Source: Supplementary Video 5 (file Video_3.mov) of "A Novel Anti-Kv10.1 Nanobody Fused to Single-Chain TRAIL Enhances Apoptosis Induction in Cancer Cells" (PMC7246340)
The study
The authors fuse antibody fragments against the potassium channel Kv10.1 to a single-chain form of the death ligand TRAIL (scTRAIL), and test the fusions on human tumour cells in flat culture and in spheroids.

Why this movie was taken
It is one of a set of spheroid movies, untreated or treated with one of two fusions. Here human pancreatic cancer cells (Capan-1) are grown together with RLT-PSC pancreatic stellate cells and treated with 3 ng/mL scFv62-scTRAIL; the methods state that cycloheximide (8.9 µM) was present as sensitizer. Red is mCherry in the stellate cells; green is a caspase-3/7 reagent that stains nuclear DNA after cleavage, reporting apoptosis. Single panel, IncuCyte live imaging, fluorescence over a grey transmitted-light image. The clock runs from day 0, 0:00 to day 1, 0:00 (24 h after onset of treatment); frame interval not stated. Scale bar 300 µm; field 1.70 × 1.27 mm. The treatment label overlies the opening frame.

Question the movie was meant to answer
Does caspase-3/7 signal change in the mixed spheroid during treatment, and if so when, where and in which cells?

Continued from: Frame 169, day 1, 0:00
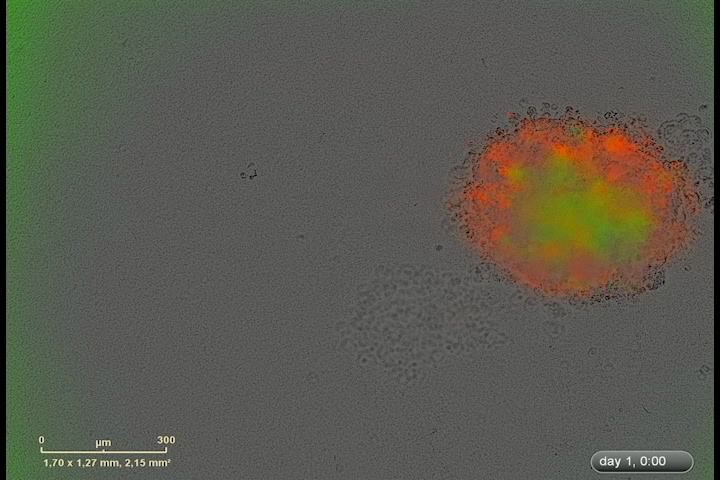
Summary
The spheroid combines unlabelled Capan-1 cancer cells with mCherry-positive stellate cells. The fusion should dock onto Kv10.1-bearing cells and cluster TRAIL death receptors, while cycloheximide removes short-lived inhibitors. Caspase-8 would then activate caspases-3/7, whose activity the DNA reporter shows late and cumulatively.

At 0:00 and 1:00 no reporter-channel light is visible even over medium, so those blanks may not be true readings. By 3:00 background glow had appeared and the mass had been carried about 0.4 mm, probably by plate handling. From 3:00 to 9:00 the tissue showed no distinct reporter signal, while rounded cells loosened from its rim and the mCherry-bearing body drew in. Faint specks at 10:00 and 13:00 were uncertain. At 14:00 apoptosis became convincing, with a central glow and scattered foci. By 16:00 the glow was about 180 µm wide, and by 19:00 it had merged with a neighbouring focus into a zone about 300 µm long. It then kept brightening and, more slowly, widening to 24 h. Stellate mCherry faded meanwhile, by about a third even in reporter-poor rim tissue, yet the mass stayed cohesive. The projected body fell from about 0.29 to 0.23 mm², mostly before 13:00 and so before the caspase rise. The staggered onset fits cells reaching their death threshold at different times.

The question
The movie answers partly. Caspase-3/7 signal clearly increases: it is absent at 3:00, uncertain at 13:00, established by 16:00 and strongest at 24 h. It lies mainly in the centre in projection, with smaller flank and upper-rim sites; its true depth is unknown.

Which cells die is not answered. The central signal lacks nuclear outlines and overlaps both mCherry-rich and mCherry-poor tissue, so both types may be dying, unproven. The cause is only partly addressed. The study's untreated mixed spheroid also develops central signal, visible by about 12:00, and matches this one at 14:00; afterwards the treated core climbs to about four times the untreated level at 24 h. That supports a treatment effect on top of spontaneous core death, from one spheroid each. Whether the untreated spheroid received cycloheximide is not stated, so cycloheximide alone and a non-binding scTRAIL fusion are still needed. The glow at the field edges is background and was excluded.

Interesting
1. Apoptosis is strongest centrally, whereas the rim should meet drug first, and the untreated spheroid shows the same central pattern more weakly. In colon and lung cancer spheroids, starved inner cells raise DR5 and become TRAIL-hypersensitive [PMC7560834]; here inner cells could be similarly primed, already dying of starvation, or simply add up along the thickest path. The pattern is clear; the cause is a guess. Cleared-spheroid confocal imaging with labelled fusion, a hypoxia probe, DR5 and cleaved caspase-3 would test it.

2. Clearly detached, unlabelled cells lack distinct reporter signal throughout. The out-of-focus group beside the spheroid also covers roughly twice the area at 24 h as at 3:00, most of the gain coming in the first hours. These cells could be resistant survivors, low in receptors, or already dead; the group could be spreading or collecting shed cells. The silence is fairly sure, the growth less so because of focus. Collecting them for viability, receptor and regrowth assays would help.

3. Stellate mCherry fades throughout the spheroid after 13:00, whereas it stays nearly constant in the untreated one. Stellate cells may be dying, perhaps as neighbours of fusion-coated cells, or cycloheximide may prevent mCherry replacement. The loss is fairly sure, since it occurs in rim tissue with little reporter and sharp cell outlines; the cause is open. Nuclear-tagged stellate cells, a membrane-integrity dye and cycloheximide alone would separate these.

